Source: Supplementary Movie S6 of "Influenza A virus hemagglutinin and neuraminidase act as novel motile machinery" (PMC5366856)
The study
The authors film single fluorescent influenza A particles on glass coated with fetuin, a sialic-acid-bearing protein serving as virus receptor, and test how the surface proteins hemagglutinin (HA, binds receptor) and neuraminidase (NA, cleaves sialic acid) affect particle behaviour. There are no cells in this assay.

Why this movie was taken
It is one of a set comparing wild-type A/Puerto Rico/8/34 (PR8, H1N1) virus with two NA catalytic-site mutants made by reverse genetics. This one shows the R103K mutant (arginine 103 to lysine). Particles carry the lipophilic dye R18 and appear as white spots on black. Imaging is by TIRF microscopy (150× objective), which lights only particles close to the glass. The coating is 10% fetuin, the rest albumin. Single panel. Images were usually taken every 1 s for 15 min; the movie plays at 50× speed, but the exact time per file frame is unsure and no clock is visible. Scale bar 1 µm (white bar, lower right of the first frame).

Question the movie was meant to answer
How do particles carrying this NA mutation behave on the receptor-coated surface over time?

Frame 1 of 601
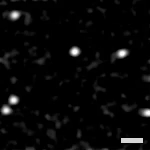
Six influenza particles sit within TIRF range of the receptor-coated glass, most likely held by HA. Each HA grips sialic acid on fetuin only weakly, so a virion normally stays down through many simultaneous bonds that break and re-form. NA cuts sialic acid from the glycans, removing binding sites beneath and around the particle. In wild-type virus, cleavage on one side with fresh binding on the other could let a particle roll or creep without letting go. R103 probably corresponds to one of the three conserved arginines that hold the sialic acid carboxylate in the NA active site (R118 in N2 numbering), so lysine there should impair cleavage while HA is left intact. The experiment therefore asks what HA-bound particles do when receptor removal is weakened: stay fixed, jiggle in place, crawl or detach.

The R18-labelled particles are well separated, except for two lying about 0.55 µm apart at lower left. Their spots are diffraction-blurred to several times the size of a roughly 100 nm virion. The slightly elongated ones could be longer virions, touching pairs or particles that moved during exposure. The dim patches are probably background or stray dye. One frame shows proximity to the surface, but neither motion nor NA activity.

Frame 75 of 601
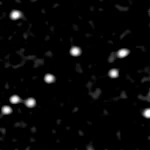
The six resident R103K particles stay bound without crawling or detaching, while three more join them from the solution. The virion at the right edge flickers to about two-thirds of its brightness over roughly the first 25 frames, then steadies, as if a loose tether were drawn closer to the glass; its fellow residents show no such step. The residents' shifts of about 0.05 µm or less are largely shared in direction, which points to stage drift. So many HA–sialic acid bonds probably hold each virion and outlast the loss of any single one. That fits weakened receptor cleavage, but cannot prove it without wild type.

The newcomers are absent until late in the interval, then appear within about six frames of one another, as bright as the residents and well inside the field, without visible tracks leading to them. Capture from the fluid into TIRF range is therefore likelier than sliding in along the glass, though a fast approach could have been missed. The one landing about 0.7 µm from the lower-left pair did not visibly split from it, since both neighbours remain bright. Three arrivals so close together could be chance or a pulse of fluid.

The elongated particle at right keeps its shape and orientation, making motion blur unlikely and favouring a longer virion or touching pair.

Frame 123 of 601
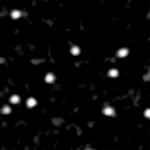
All nine bound R103K virions, including the three recent arrivals, hold their sites while a tenth lands. The earlier newcomers have therefore moved beyond a brief touch: each probably formed several HA–sialic acid bonds soon after contact and now stays anchored as firmly as the residents. Their shifts remain about 0.05 µm or less, with no steady crawl, so any bond breaking and re-forming is not carrying virions forward. Weak receptor cleavage would explain this, though low NA content or simply too little time could too.

The new particle is absent until just before the end, then appears at full brightness about 1.75 µm from its nearest neighbours, which all stay in place. This favours capture from solution over splitting or sliding and shows that HA-mediated landing continues, making a one-off fluid pulse less necessary for the earlier arrivals. Its slightly irregular outline could reflect a longer virion, a small cluster or movement while settling.

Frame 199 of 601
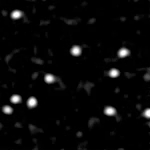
All ten R103K virions stay bound at their sites, and none lands or leaves. The tenth now also looks stably anchored: it holds its place throughout, as the earlier newcomers did, so HA again seems to have built a multivalent hold soon after contact. The particles end about 0.02 µm displaced in the same direction, as stage drift would produce. One between the central virion and the lower-left group departs from that shared shift by only about 0.02 µm, which does not grow into travel and is close to localisation noise. HA bonds may still be exchanging beneath each virion, but without net transport or release, as expected if NA clears too little receptor.

The pause in landings could be chance, given so few events, or fewer virions left in solution. The particle at right keeps an elongation of about 1.3 and the same tilt, and the tenth stays about as elongated in a different direction. That persistence favours longer virions or touching pairs over movement while settling, although several other spots share a weaker tilt, so the optics could contribute.

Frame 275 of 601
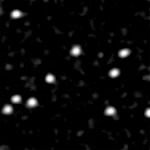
An eleventh R103K virion touches the receptor surface but is not held firmly, apparently because HA cannot yet build a lasting grip. Faint flickering signal starts at a previously dark site late in the interval. It then reaches resident brightness for no more than about three frames, roughly 0.85 µm from the upper-right virion, and falls back to a faint signal that comes and goes. That faint signal lies within about 0.2 µm of the bright contact and is stronger than on empty glass, so the virion may still hover there on a few bonds, partly out of TIRF range, though complete release with other visitors cannot be excluded.

Virions held by only one or a few weak HA bonds can rise or let go without NA, whereas many simultaneous bonds rarely all break together. A receptor-poor patch or residual NA cleavage could also explain this weak hold, and bleaching seems unlikely when its neighbours stay bright. Landing therefore does not lead to firm anchoring at every contact, and virions clearly remain in solution.

The ten bound virions stay put, with mostly shared shifts of a few hundredths of a micrometre, so multivalent attachment still outlasts any receptor loss beneath them.

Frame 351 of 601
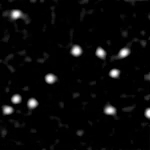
An R103K virion is again bright within TIRF range near the earlier brief contact, and this time it has lasted longer. It turns bright late in the interval, about 1.05 µm from the upper-right virion and about 0.2 µm from the first contact, and holds its place to the end, so HA may now have made enough bonds to keep it close for a while.

Faint signal comes and goes at this site throughout the interval before that. The same virion may have hung on by a few HA bonds, dimming as it rose away from the glass and brightening when it came closer. A second virion landing by chance, or a receptor-rich patch favouring repeated capture, would also fit, since no track links the contacts and the bright positions differ.

The other ten stay anchored, with shifts of only about 0.05 µm or less and no crawl or release. The right-hand virion of the lower-left trio grows somewhat dimmer and unsteady in brightness late in the interval without leaving its place, which could mean a slightly looser hold. Firm multivalent attachment still dominates, as weak NA cleavage would predict.

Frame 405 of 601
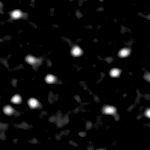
The newest R103K virion, the eleventh, loses its hold after only some 20–25 frames of firm brightness. It fades early in the interval to a faint, intermittent signal, while its neighbours stay bright, so lifting or release is likelier than bleaching. A contact nearly as bright returns later, about 0.2 µm away, lasts only a few frames and fades again. Repeated failure here fits a few weak HA bonds on a receptor-poor patch, with either one virion bobbing on a loose tether or several brief visitors; residual NA cleavage could also contribute.

The right-hand virion of the lower-left trio dims sharply midway, then returns slightly brighter than before within about 0.05 µm. It may have swung away from the glass on a few remaining bonds and settled closer, although exchange with another virion cannot be excluded.

At the very end, a dimmer, smeared particle appears about 1.2 µm from the nearest resident, probably a virion arriving or passing while still mobile. The ten established sites remain occupied without crawling, so strong anchoring still dominates and weakly held contacts account for the turnover.

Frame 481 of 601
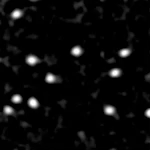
The late newcomer settles into a hold instead of passing through, giving eleven R103K virions at stable sites. It keeps the place where it first appeared, about 1.2 µm from its nearest neighbour, dims once early on, then brightens unevenly until it roughly matches the residents, which show no matching rise. Under TIRF this fits a virion loosely tethered at first, then drawn closer as more HA molecules bind sialic acid and its swinging narrows. Dye or virion reorientation could contribute. It does not appear to travel: its net shift is only about 0.05 µm.

The other ten remain attached without crawling or release, including the lower-left virion that had dimmed and recovered. Near the failed contact site, faint signal still comes and goes, at times fairly bright but below the residents, and is on average stronger than on empty glass. A loosely tethered virion hovering there, or repeated brief visits, is therefore likelier than background, though no lasting rebinding follows. Binding still outweighs receptor clearance, as expected if R103K weakens NA.

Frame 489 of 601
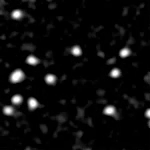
A twelfth R103K particle, probably a small cluster, has reached the receptor surface, so HA-mediated capture from solution continues. It is absent until past the middle of the interval, shows briefly as a faint smear, then appears about 1 µm from its nearest neighbours. All of these keep their places and brightness, so it did not split off from them, and no track suggests that it slid in.

This arrival is larger than any resident, carries roughly twice the total signal, and is stretched obliquely. Two virions stuck together, or one longer virion, would carry more R18 and probably offer more HA for binding; PR8 virions are known as mostly spherical (PMC4226562), which favours a pair. Movement during exposure could stretch the spot but would not by itself add light. Its last two views share even their background pattern and probably repeat one exposure, so they cannot show whether it is anchored or only touching.

The other eleven, including the recently settled newcomer, stay attached with no crawl or release, so multivalent binding still holds against whatever cleavage R103K NA retains.

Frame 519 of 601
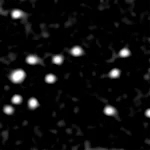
The large twelfth arrival is now held at the receptor surface, which the previous view could not show: it keeps its place to within about 0.05 µm and stays brighter than every resident. Its oblique stretch also persists in the same direction, so smearing from movement becomes unlikely, and a longer R103K virion or two stuck together fits better. Either would offer more HA to engage sialic acid, which may help explain its prompt, steady hold, though single-sized newcomers have anchored too.

A thirteenth virion is captured just before the end. It is absent until then, and appears at resident brightness about 0.9 µm from its two nearest neighbours, which neither move nor fade, so landing from solution is again likelier than splitting or sliding. Its contact is too recent to tell anchoring from a brief touch.

The other eleven remain bound without crawling or release. Virions are accumulating because capture outpaces escape, consistent with weak receptor cleavage by R103K NA.

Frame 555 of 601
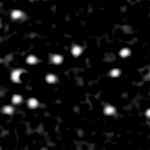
The thirteenth R103K virion has gone from fresh contact to a stable hold: it stays at resident brightness throughout without drifting from its site. HA has therefore probably built enough bonds to sialic acid to anchor it, as with most earlier arrivals. All thirteen sites remain occupied, with no new landing, release or crawl, so binding still outlasts whatever receptor removal the mutant NA achieves.

The large twelfth particle keeps its full size until near the end, when it abruptly becomes a crescent, its left side still in place, and loses about a third of its signal. A bite this sharp is finer than diffraction allows, so it is probably a processing effect and does not show a bent virion. One partner leaving a pair remains possible, but a smaller notch earlier filled in again, so loss cannot be inferred.

Faint signal recurs near the failed contact site without reaching resident brightness; it stays well above typical empty glass, so a loosely tethered virion hovering there, or brief visits, is likelier than background.

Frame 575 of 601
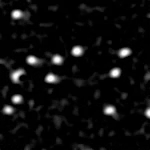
One firmly seated R103K virion has now lost its close hold, the first such event at this site to end in near-darkness. The right-hand member of the lower-left trio, captured early in the movie, stays bright until late in the interval, then fades in place within a few frames to a faint trace that is still above empty glass. Its neighbours keep their brightness and it leaves no track along the glass, so lifting toward or out of TIRF range is likelier than crawling or bleaching; the remaining trace suggests it may still be tethered. This virion dimmed and recovered before, so its few HA bonds may always have been marginal. Residual NA cutting could have thinned its receptors further, or the bonds may have broken together by chance.

Near the upper-right virion, the failed contact site has fallen quiet, so whatever hovered or visited there has probably gone.

The other twelve sites hold without crawling, including the thirteenth arrival. The large particle's notch persists, so it no longer looks momentary, but its sharp edge still points to processing.

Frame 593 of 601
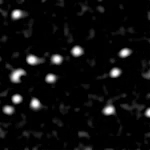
A bright R103K virion is back in the lower-left trio, but not exactly where one faded. A faint trace stays at the old right-hand site through the first half, brightens there to an intermediate level, and then a spot matching its neighbours appears about 0.1 µm beyond it, roughly 0.15 µm from the position held before the fade; the neighbours show no comparable rise or shift. A virion swinging on a few remaining HA bonds, then pulled down on a neighbouring spot as more HA engages sialic acid, would look like this under TIRF, and this one has dimmed and recovered before. Capture of a second virion nearby remains possible, because nothing bright bridges the step. Rebinding of either kind requires that receptors survive there, which fits weak cleavage by the mutant NA.

The other twelve sites hold without crawling, so all thirteen are occupied again. The large particle's sharp notch persists and still looks like processing.

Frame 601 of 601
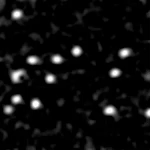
All thirteen sites on the receptor surface remain occupied as the movie ends, with shifts of no more than about 0.05 µm and no crawling. The bright R103K virion in the lower-left trio, whether returned or a replacement, stays as bright as the firm residents, so HA has probably drawn it into a close, multivalent hold. The leftmost member of that trio dims modestly in place, which could mean a slightly looser tether, some bleaching or just flicker.

Over the whole movie, occupied sites rose from six to thirteen: virions arrived from solution, mostly stayed where they landed, and only weakly held ones blinked out or left. This fits an NA too impaired to clear sialic acid, leaving HA binding to dominate, but only comparison with wild type can show that the mutation causes it.

The large particle's notch is now a small dark hole partly ringed by faint signal, which strengthens the case for processing over loss of a partner virion.

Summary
Influenza virions are captured on fetuin through many weak HA–sialic acid bonds; without NA activity such multivalent binding is virtually irreversible (PMC6107293). NA can undo that grip by cutting receptors, and in wild type this could also let bonds renew directionally. Here R103K virions mainly accumulated and stayed. If frames were 1 s apart, the movie lasts about 10 min, but the interval is uncertain.

Six virions were bound at frame 1, nine by frame 75 and ten by frame 123. Contacts near the upper-right virion failed to hold: bright at about frame 261, from 337 to 359 and at 391–393, with faint flickering around them from about 253 to 555. So landing does not guarantee anchoring. Stable newcomers followed at frames 405, about 489 and 519, giving thirteen. All six original virions were still in place at frame 601, shifted about 0.1 µm in the same direction, as stage drift would produce; once this is removed, the five lying fully inside the field moved 0.04 µm or less.

One virion in the lower-left trio faded to a faint trace around frame 575, and a bright one was back by 591, roughly 0.15 µm from the earlier position while its neighbours barely moved. Reattachment nearby and replacement by another virion both remain open.

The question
R103K virions mostly bind and remain fixed, with no sustained crawling or gliding. Frames 1, 199 and 601 show the original six persisting, and frames 199, 481 and 555 show newcomers holding their sites. Exceptions are the failed contacts (frames 253–555) and the trio virion that faded and returned displaced (571–591). That single step is not continuous motion.

The companion movies supply the contrast. Tracked in the same way, none of the twelve R103K virions lying fully inside the field strayed more than 0.2 µm. Seven of 18 wild-type tracks and twelve of 25 R278K tracks strayed more than 0.5 µm, with wild type reaching about 1.8 µm. So the surface supports travel and the R103K arrest is specific to this movie in the PR8 set, although each virus is represented by one small field and tracks can swap where particles meet. In related work, inhibiting NA completely halted influenza A movement (PMC5752937), which fits weakened NA here. Receptor cleavage was not measured in these frames, and slow movement below about 0.05 µm, or movement needing longer filming, would be missed.

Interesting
First, some virions seem loosely tethered before or between firm holds. The right-edge virion steadied after about frame 25, the newcomer seen at frame 405 brightened by 481, and the trio virion dimmed, faded to a trace and reappeared displaced. HA bonds may be building and breaking in number. I am moderately confident for the newcomer, less so for the trio virion, where replacement is possible. Faster imaging with calibrated TIRF depth, unclipped brightness, and washing away free virus would separate these.

Second, repeated short contacts and lingering faint signal near the upper-right virion (frames 253–555) suggest one virion bobbing on a few bonds, or a patch whose receptor density allows capture but not anchoring. Confidence is low, from one site. Labelling sialic acid with lectin, varying fetuin and adding an NA inhibitor would test this.

Third, a larger particle with roughly twice a resident's signal landed around frame 489. NA normally strips sialic acid from viral glycoproteins and so prevents self-aggregation (PMC3341378), and PR8 is mostly spherical (PMC4226562), so a pair or clump is likelier than a longer virion. Confidence is low to moderate. Electron microscopy, and comparing particle sizes with wild type before and after bacterial sialidase treatment, would tell.

